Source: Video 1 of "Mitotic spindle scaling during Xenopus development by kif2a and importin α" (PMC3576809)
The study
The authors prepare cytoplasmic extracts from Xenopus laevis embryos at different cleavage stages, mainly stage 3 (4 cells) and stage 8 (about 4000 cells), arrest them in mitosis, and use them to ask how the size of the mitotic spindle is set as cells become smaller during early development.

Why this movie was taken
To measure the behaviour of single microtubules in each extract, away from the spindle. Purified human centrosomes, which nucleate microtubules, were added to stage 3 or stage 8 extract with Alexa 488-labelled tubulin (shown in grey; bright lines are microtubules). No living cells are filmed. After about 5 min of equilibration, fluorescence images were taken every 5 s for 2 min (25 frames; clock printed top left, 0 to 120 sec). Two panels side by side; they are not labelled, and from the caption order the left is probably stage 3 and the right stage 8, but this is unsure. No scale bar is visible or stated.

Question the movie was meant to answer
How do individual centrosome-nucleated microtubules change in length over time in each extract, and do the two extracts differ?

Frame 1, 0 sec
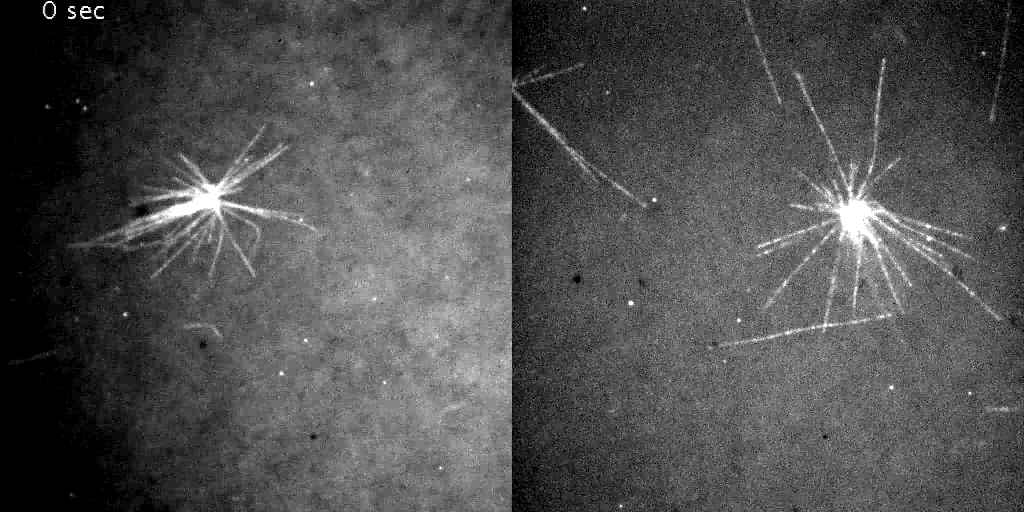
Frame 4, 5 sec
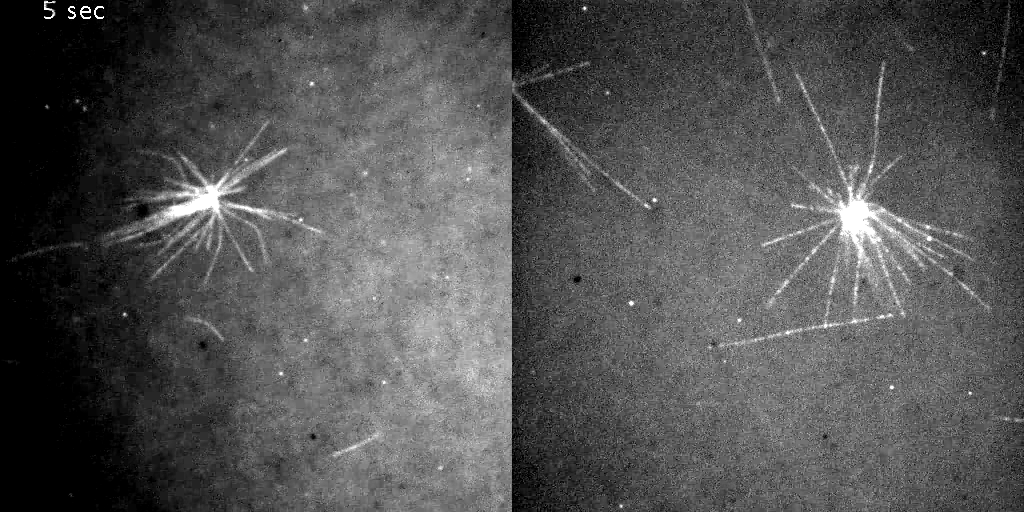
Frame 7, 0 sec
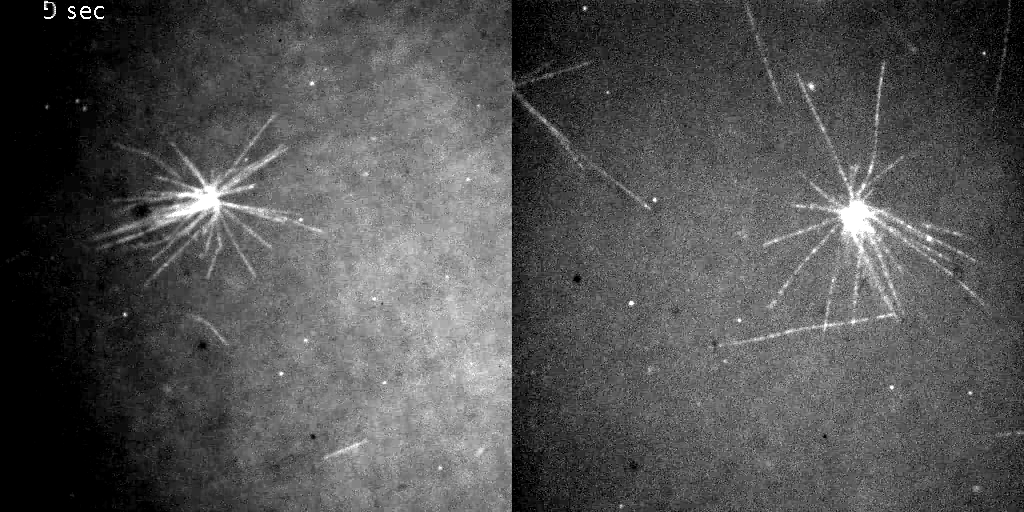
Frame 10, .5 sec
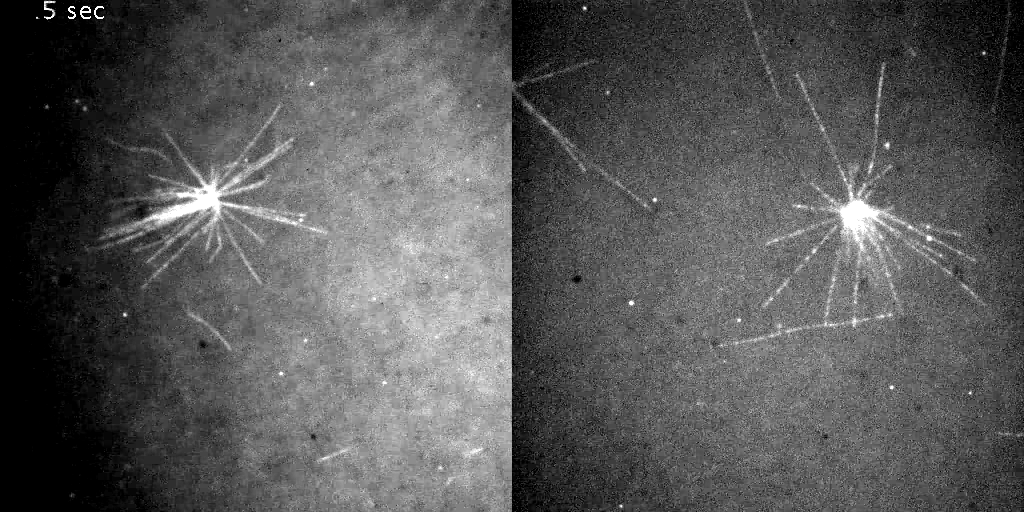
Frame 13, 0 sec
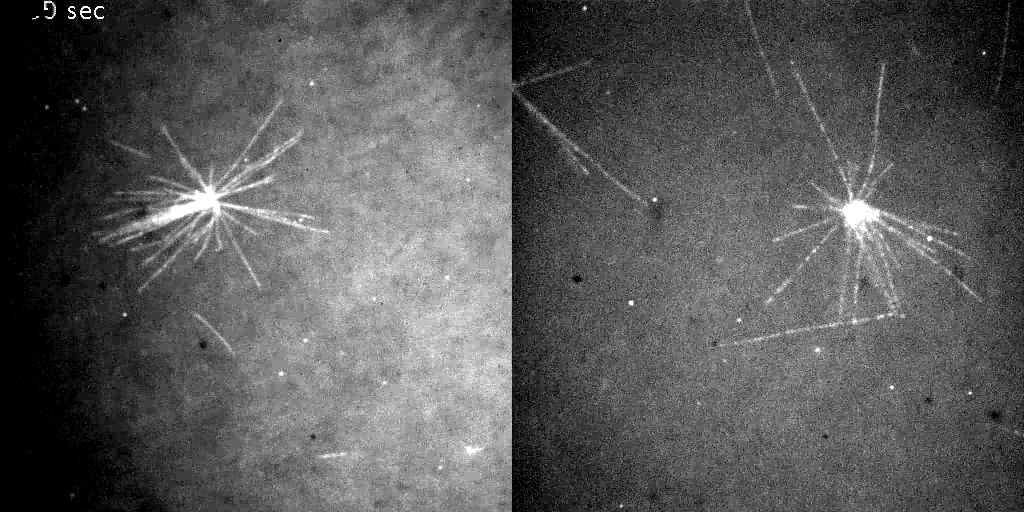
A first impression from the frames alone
Most left aster ends gain length while most right aster ends hold or shorten. Frames: almost every traceable attached microtubule on the left ends longer than it started, many by small repeated steps. On the right, one long upper microtubule clearly grows and the others hold or lose a little. The pace of the one growing right tip is close to that of the left tips, if magnifications match. Inference: the extracts may differ in the fraction of ends that keep growing (catastrophe, pausing or rescue) rather than in polymerisation speed. That could limit spindle length in later embryos if left is stage 3. Panel identity is not proven, and there is one main aster per extract.

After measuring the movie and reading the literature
Microtubules lengthen in one extract, stall in other
In this movie most traced microtubules of the left aster lengthen over two minutes while 15 of 16 traced in the right aster stand still or shorten; the paper already reports that the extracts differ in how often microtubules start to shrink and not in growth speed, although the right aster looks more stalled than rapidly shrinking.

What cannot be tested comes first: the panels are unlabelled, there is one main aster per extract, and no other movie shows tubulin-labelled asters in extract. Stage, cause and mechanism therefore remain inferred.

What is seen is clear. I traced 16 microtubule paths in each main aster. On the left 14 of 16 ends finish more than 8 px longer (median +39.5 px). On the right 1 of 16 gains, seven hold and eight shorten (median -8 px). Removing overlapping or poorly fitted paths gives 11 of 12 and 1 of 12. Drift is at most 1 px, no frames repeat and right beads keep their brightness, although two left beads change and the left background rises 38%.

The first reader overstated the left side. Most of my left paths were chosen in the last frame, which favours survivors. Chosen in the first frame, about 7 of 12 gain and the rest shrink or are mixed. On the right, choosing in the last frame still gives only one clear gain. Counts of crossings without hand-picking agree: at 110 px, left 3 to 11, right 11 to 8.

The main inference, that ends differ in how long they keep growing and not in speed, is the authors' own. They cite this movie for threefold more catastrophe in stage 8 extract with similar growth, and list lower rescue. My EB1 tracking in Video 2 agrees on speed, 180 and 160 px/min. In Video 1 itself, the speed match rests on one right-hand grower.

One thing fits less well. Right ends are paused 55% of the time, or 71-78% with looser cut-offs, and only 4 of 16 ever lose more than 15 px in 25 s. Simulating the published stage 8 frequencies leaves about 1% of ends or fewer within 5 um, but the share lost outright depends on assumptions (0-66%), and Video 1 has no scale, so this is suggestive only. The old right lattice stays and fades while a new tip on the same microtubule is bright.

This may be stalling in later extract, or one poor field. All five extra paths in the right panel also hold or shorten, whereas stage 8 in Video 2 is full of moving comets. Sideways jitter does not decide whether microtubules stick to glass.

The observation stands, its reading is already published, and the pausing is a weak lead needing replicate asters.

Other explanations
1. The right sample is in a poor local state (glass contact, light damage, tired extract), so ends stall. About 33%. For: attached, second-aster and free microtubules there all hold or shorten (5 of 5 extra paths: +1, -26, -26, -32, -34 px), stronger lattice fading, abundant comets in stage 8 of Video 2. Against: one end grows, and a free microtubule drifts in. Sideways jitter does not differ (medians 0.39 vs 0.29 px, p = 0.60), so adhesion is neither shown nor excluded.
2. The left aster is not at steady state (still filling, or extract flowing). About 12% as main cause. For: background rises 38%, two left beads change brightness, outer crossings climb. Against: some left ends shrink (angle 88).
3. Fading or display contrast makes right tips appear to stop. Under 5%. Tips stay sharp, a new bright tip is detected, right beads are stable.
4. Different magnification. Cannot turn gain into no gain but could alter the speed match. Line widths 3.0-4.0 px left, 2.4-3.4 px right.

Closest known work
PMC3576809 (source, opened): nearest. Same movie, same conclusion: more catastrophe, similar growth at stage 8. What is left: the right aster in the published example is pause-dominated, which the passages I read do not mention.
PMC3576709 (eLife Insight, opened): restates similar polymerisation and higher catastrophe.
PMC8774166 (review, passages opened): describes the catastrophe result and says the mechanism does not seem conserved in zebrafish embryos or encapsulated Xenopus extract; growth speed scales with cell volume in C. elegans and sea urchin. Different parameter and organisms.
PMC7817182 (KIF21B in T cells, abstract in search only, not opened): pausing usually followed by catastrophe limits microtubule growth. Similar idea, other system.

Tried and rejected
- First tip fit locked onto wrong edges (L123, R12, R34, R90); refitted with bounds. L88 still starts on a bead (true loss about 30 px, not 76) and R215 is unreliable late; dropping these and overlapping paths leaves the result unchanged.
- Seed-frame bias: reversing it weakened the left claim to about 7 of 12.
- Simulated loss of ends as a test: rejected, 0-66% depending on assumptions.
- Adhesion by sideways jitter: no difference, p = 0.60.
- Top-edge right microtubule: its lattice marks shift along the path, so its -26 px may be movement and not shrinkage.
- Absolute speed: no scale. Line width near 3 px would suit about 0.1 um/px and left growth of only a few um/min, well under the EB1 value; inference only.

